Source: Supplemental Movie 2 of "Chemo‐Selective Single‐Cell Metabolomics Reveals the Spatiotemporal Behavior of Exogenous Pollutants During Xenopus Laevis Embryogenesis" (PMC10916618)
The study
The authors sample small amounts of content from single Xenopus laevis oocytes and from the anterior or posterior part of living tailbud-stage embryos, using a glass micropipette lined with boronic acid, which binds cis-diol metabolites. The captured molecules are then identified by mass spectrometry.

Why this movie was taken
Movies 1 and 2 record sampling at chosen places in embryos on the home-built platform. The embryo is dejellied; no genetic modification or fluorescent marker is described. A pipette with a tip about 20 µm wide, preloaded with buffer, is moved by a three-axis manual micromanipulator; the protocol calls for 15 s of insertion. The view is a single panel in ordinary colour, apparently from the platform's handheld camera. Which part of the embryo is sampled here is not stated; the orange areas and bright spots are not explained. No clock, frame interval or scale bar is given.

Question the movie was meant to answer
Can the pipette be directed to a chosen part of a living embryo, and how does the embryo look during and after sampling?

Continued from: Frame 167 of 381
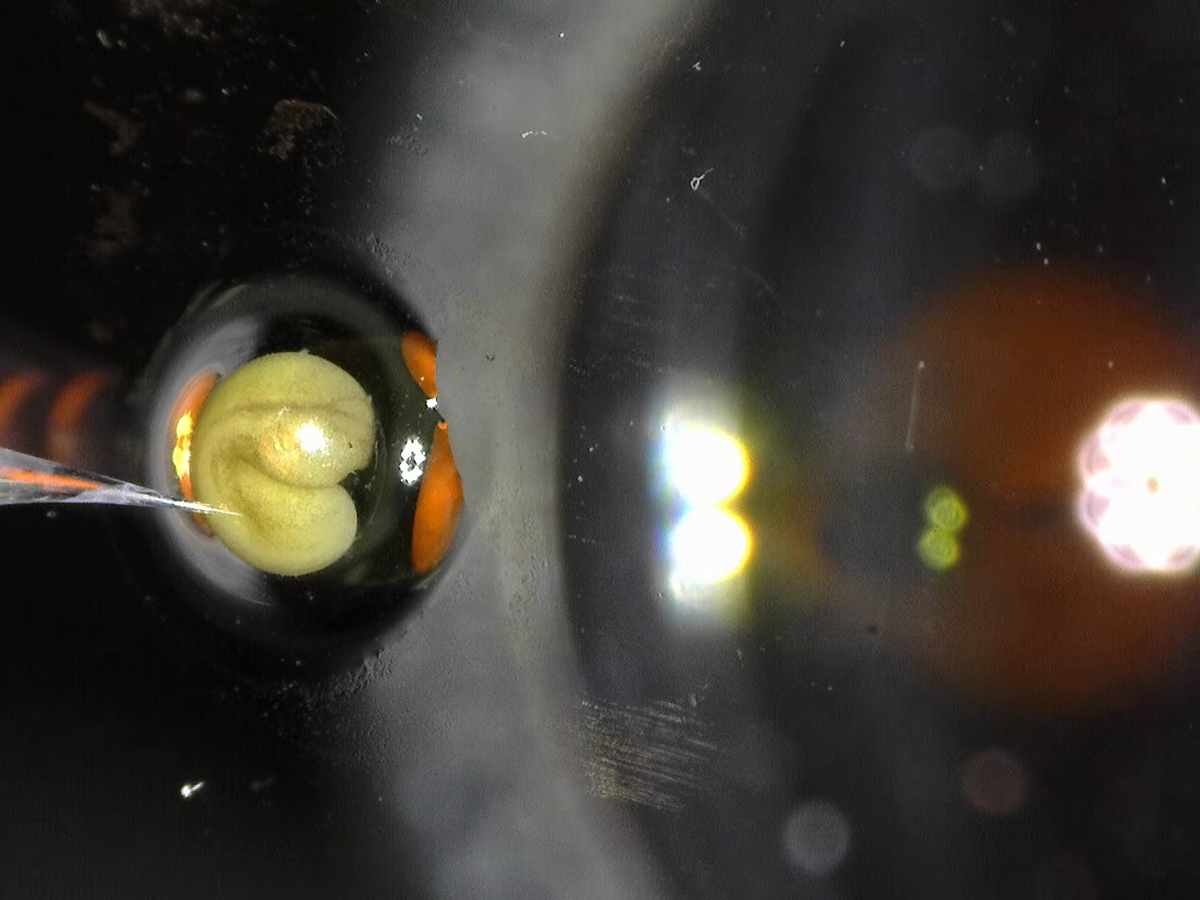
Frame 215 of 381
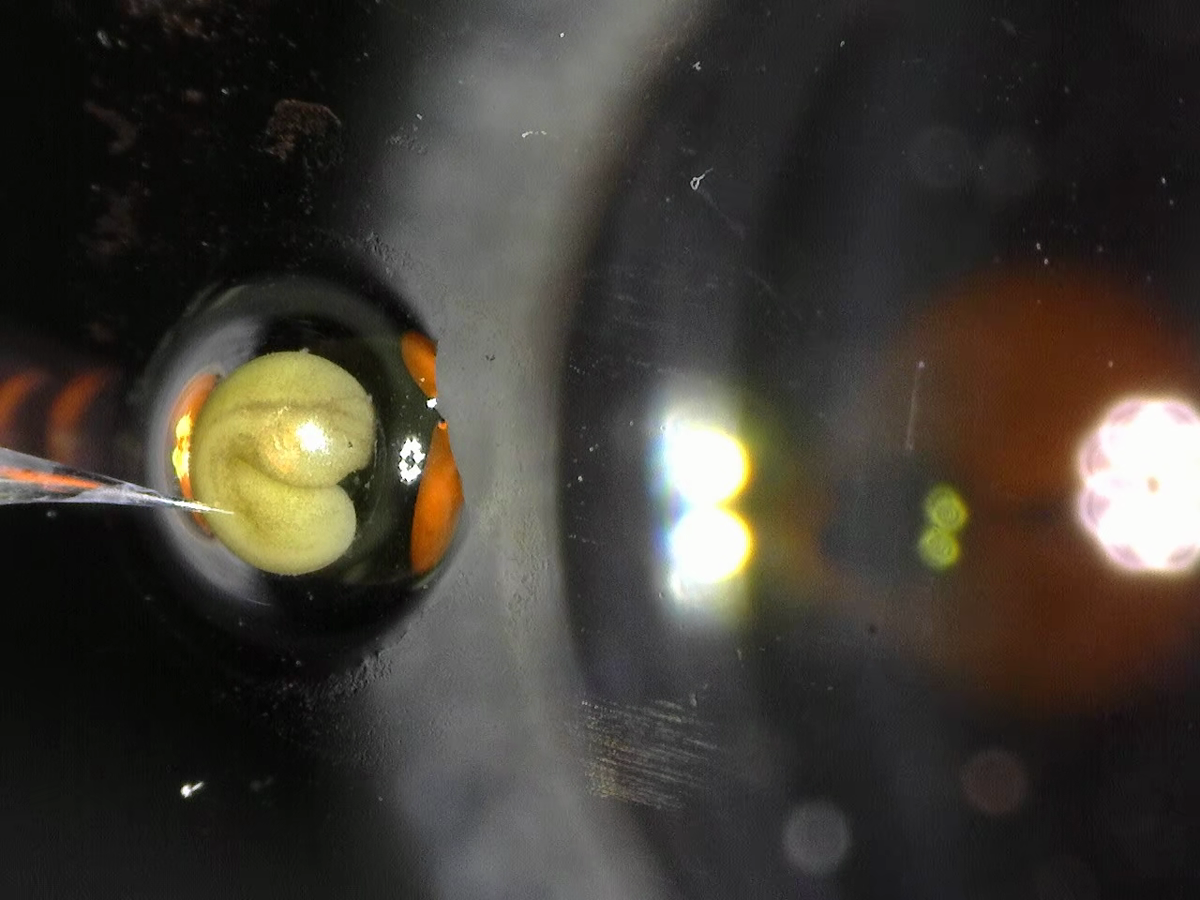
The embryo is holding the pipette almost at rest, and its tissue appears to be still settling slowly around the glass. The outer shaft does not move, yet its visible end over the smooth lobe shortens slightly further, much more slowly than before, and the shaded hollow ahead of it becomes a little shallower. Both changes fit soft, yolk-filled tissue that keeps yielding under a fixed load as cells shift and junctions readjust. In gastrula-stage *Xenopus* tissue, creep of this slowing kind is well described by a simple power-law viscoelastic model (PMC3011006). The trend modestly supports a tip lodged beneath the skin, though a thinning water film or changing glint on the glass could explain the shortening alone.

The curl and cleft stay unchanged, and the dent does not spread. With no twitch or visible yolk leak, the embryo shows no gross reaction to the lodged needle, but without a clear stage this does not show whether its touch circuits work. If the tip is inside, cis-diol metabolites could be diffusing to and binding the boronic acid lining, a molecular exchange too small to see here.

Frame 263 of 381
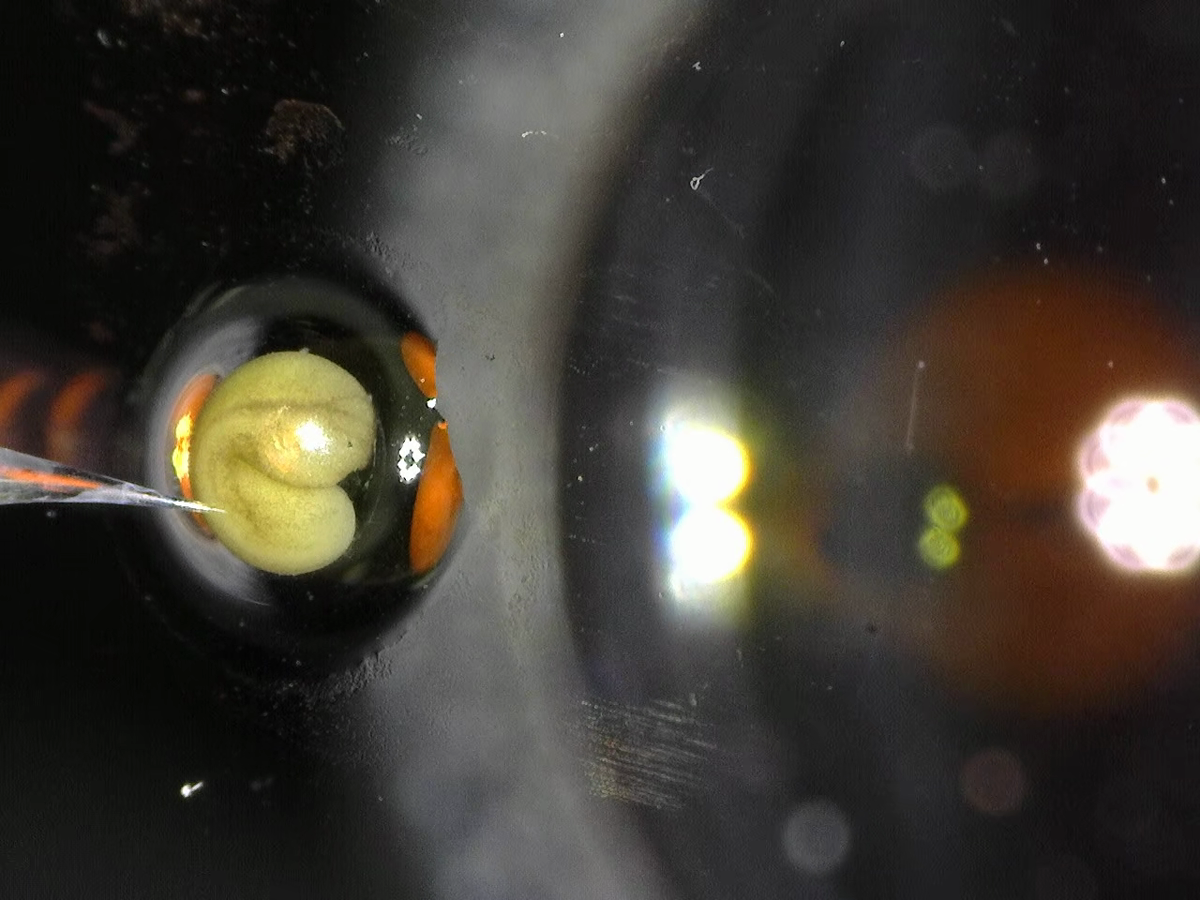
The embryo still holds the needle without any gross response, while its soft tissue probably keeps creeping around the glass. The needle's outer shaft stays where it was, but its visible end over the smooth lobe draws back toward the flank by about 4% of the body's width. Withdrawal should shift the whole shaft, so this looks more like further burial under yolk-opaque tissue, although a small tilt of the needle or a fading glint on the glass could give the same result. The dent ahead of the tip is still there and only slightly shallower, so the needle continues to load the skin.

The curl and cleft do not change, the body stays nearly in place, and no yolk or cloudy fluid appears at the entry site. If the skin is pierced, the glass or the surrounding tissue therefore keeps the opening closed to yolk, with no gross contraction or collapse. Whether the epidermis can close the hole itself remains untested while the needle is still in place, and any metabolite capture by the boronic acid lining remains invisible.

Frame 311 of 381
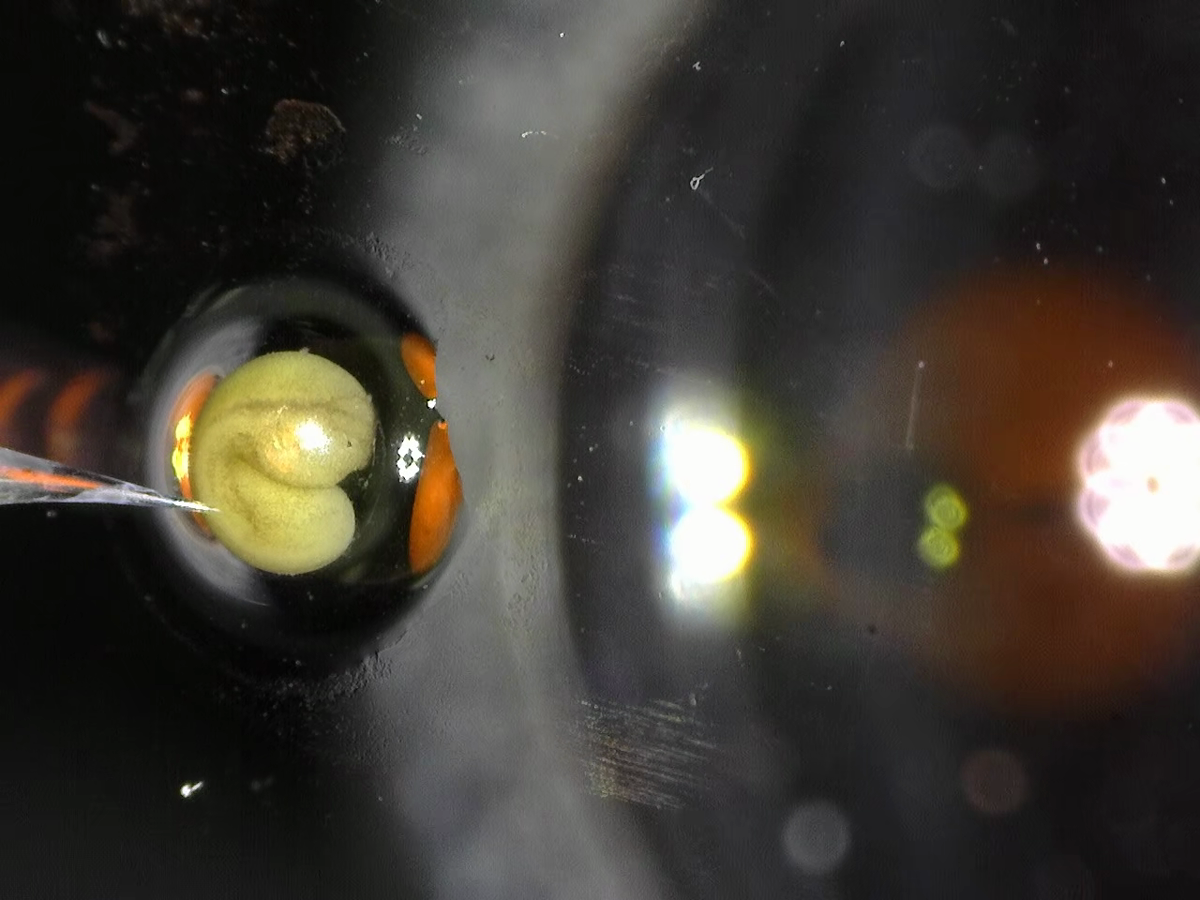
The embryo still tolerates the lodged needle without any gross reaction, and its tissue probably continues to creep around the glass. The outer shaft keeps its position, but its visible end draws back a little further toward the flank of the smooth lobe, so that only a short length of glass now shows inside the body outline. The hollow ahead of it also keeps lightening, yet about half of its greatest shading remains. This slow trend has continued over several intervals without a sudden step, which fits passive flow of soft, yolk-filled tissue under a steady load better than a sudden contraction. An actomyosin-driven closure around the glass, as known from *Xenopus* embryonic wounds, could contribute, but no radial pucker marks it here. A fading glint on the glass could explain the shortening, but not the slow easing of the dent.

The curl and cleft are unchanged, the body barely creeps, and no yolk escapes. The lodged needle therefore causes no visible collapse or twitch, but wound sealing and recovery remain untested until it is withdrawn.

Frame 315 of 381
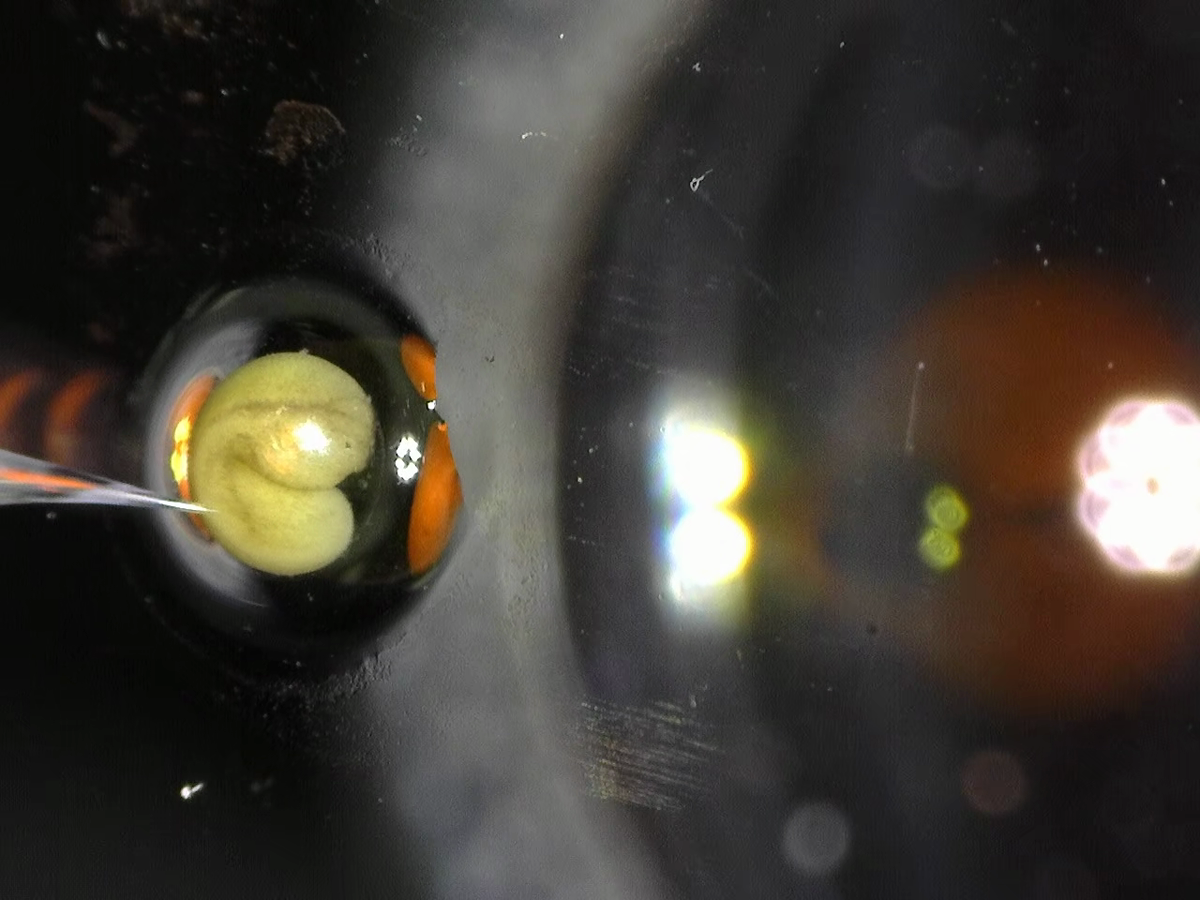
The embryo's tissue is probably beginning to release the needle, but the skin has not visibly let go. After several still frames, the glass suddenly loses its sharp surface markings in the latest one, and the shaft looks slightly narrower away from the embryo. This fits a tapered needle caught in motion, probably at the start of withdrawal, although a vibration or small rotation could look similar. The point where the glass meets the flank of the smooth lobe stays almost fixed. If the shaft is sliding outward, that would support a tip lodged beneath the skin, with hidden glass replacing the length drawn out.

The embryo barely shifts, and its curl and cleft hold, so little pulling force seems to reach the whole body. Soft tissue around the glass may be shearing locally while friction and adhesion resist it. No tented skin, twitch or yolk leak is clear, and the wound remains hidden, so its sealing is still untested.

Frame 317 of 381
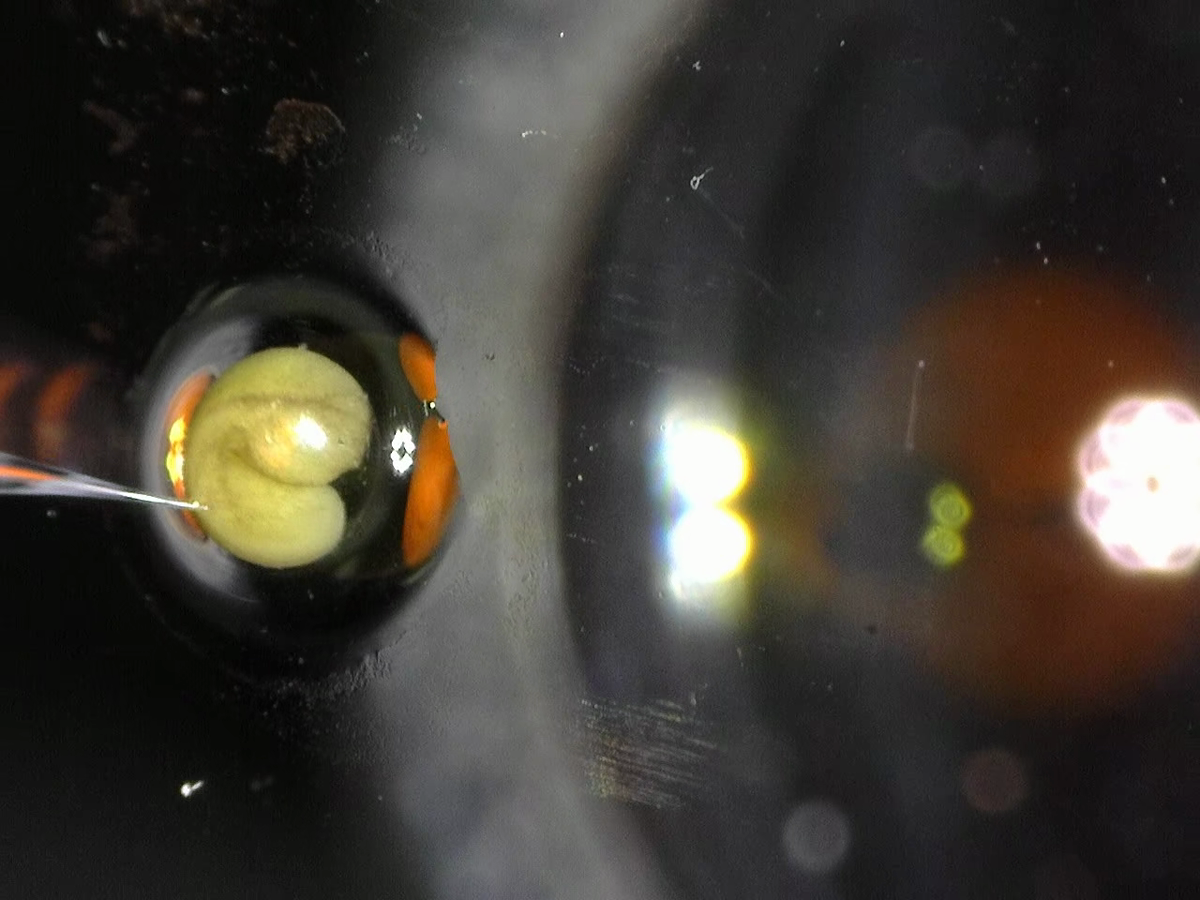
The embryo's tissue is now gripping the withdrawing needle strongly enough to be dragged with it, and the dent made by the push is pulled out. As the shaft slides out and its visible part thins, the body follows a short way toward the needle, giving up about half of its earlier displacement. The smooth lobe moves more than the ridged part, so the body is turning or deforming slightly. The shaded hollow that persisted throughout the insertion disappears over the same frames, as expected if the skin is drawn outward instead of pressed in. All of this tracks the needle and reverses the earlier push, which points to passive traction rather than a twitch.

Small bright beads have appeared, one where the glass meets the flank and a fainter one at its visible end. They may be skin or envelope drawn into a tent around the shaft, a little extruded yolk or tissue, or a film of liquid clinging to the glass. Stretched epidermis with cells adhering to the glass would probably transmit the pull, while the shaft slips outward faster than the body follows. This strengthens the case for a lodged tip, though capillary drag from the moving liquid could contribute. The skin has not clearly let go, so the wound remains hidden.

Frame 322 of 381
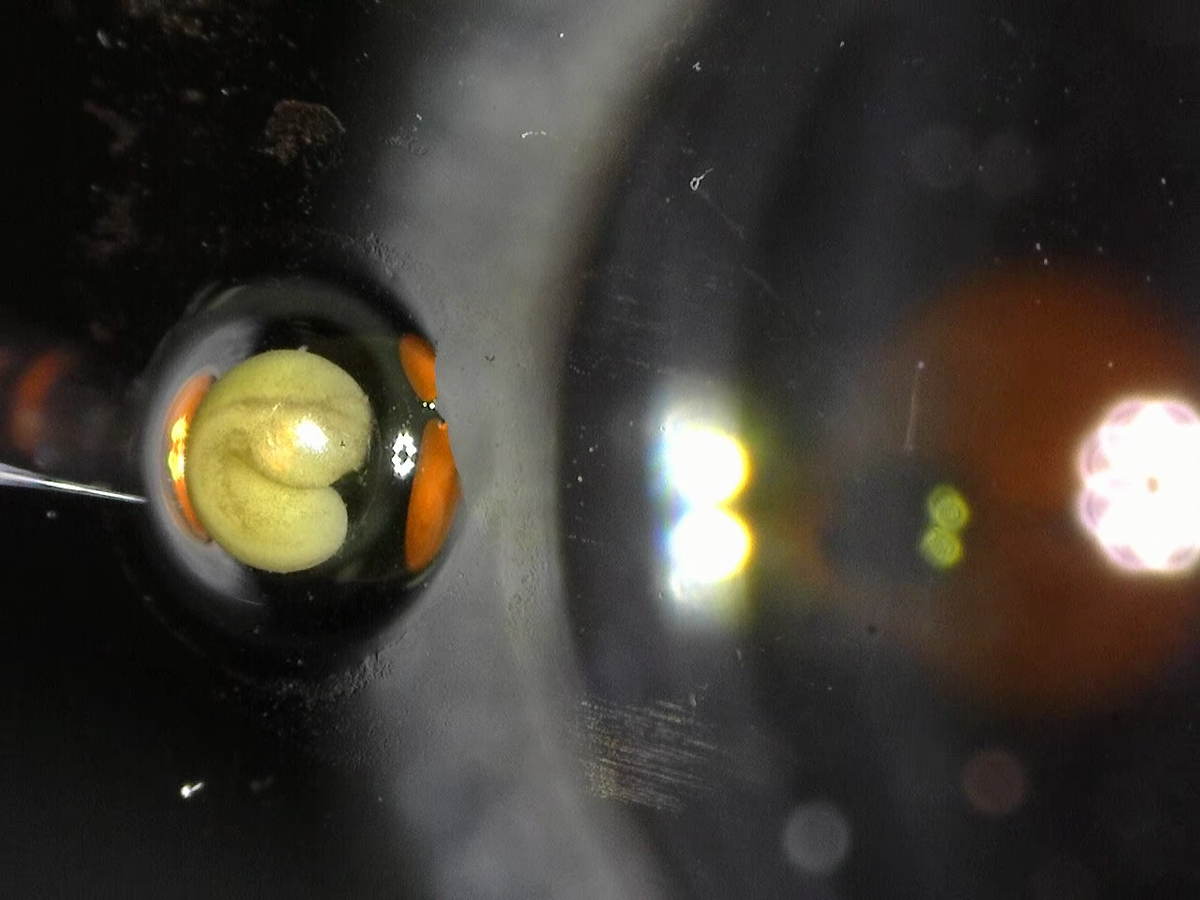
The embryo has let go of the needle, and its skin shows no visible hole at this resolution. The smooth lobe begins to spring back while the glass still overlies its flank, just as the bead at the body's edge vanishes, so this is probably the moment when the stretched skin or envelope slips free. The tip then clears the body outline and leaves the drop. By the end the embryo has recovered nearly half of the distance it was dragged, then settles. A recoil that begins when the grip fails fits elastic soft tissue and liquid rather than a twitch. The faint bead at the needle's end lasts slightly longer and is gone once the tip reaches the body's edge. The beads were therefore more likely tented skin, envelope or a liquid film than a lasting plug of extruded yolk, though a small fragment could have left on the glass.

No yolk or cloudy fluid streams out, and the curl and cleft hold. Tissue pressing together probably narrows the hole first. In *Xenopus* oocytes, calcium entry triggers vesicle fusion that rapidly reseals torn membranes (PMC6223217). In blastula-stage embryos, an actomyosin cable then closes even excised epidermal wounds, by about half in 10 minutes (PMC3820245). Neither repair step is visible here, and a hole about 20 µm wide could easily go unresolved.

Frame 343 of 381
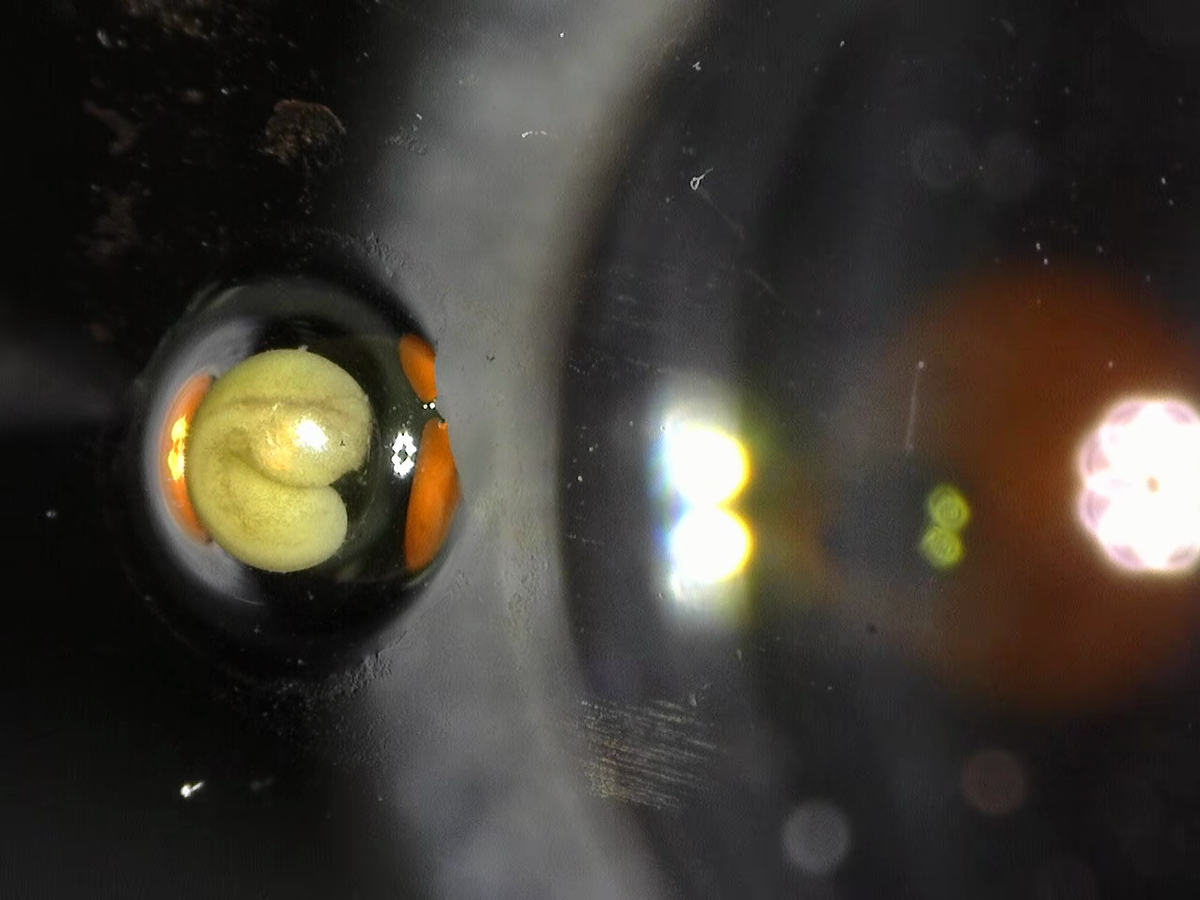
The embryo stays at rest now that it is free of the needle, with no delayed reaction to being sampled. The pipette retreats steadily out of view, while the body keeps its position, curl and cleft and shows no twitch. The small drift after release has therefore stopped, as expected if the mechanical load ended with the needle's exit.

The flank of the smooth lobe stays smooth, without visible gaping, pucker or yolk cloud. In a larger wound, epidermal tension would tend to pull the edges apart and internal pressure could push yolky cells out, so any hole is probably small or pressed shut by the surrounding tissue. The smooth skin cannot show whether torn membranes have resealed or the epidermis has closed, because a hole near the tip's width may be unresolved, and a slow leak of clear fluid would also escape notice. Short-term integrity is supported, but survival and normal development are not tested here.

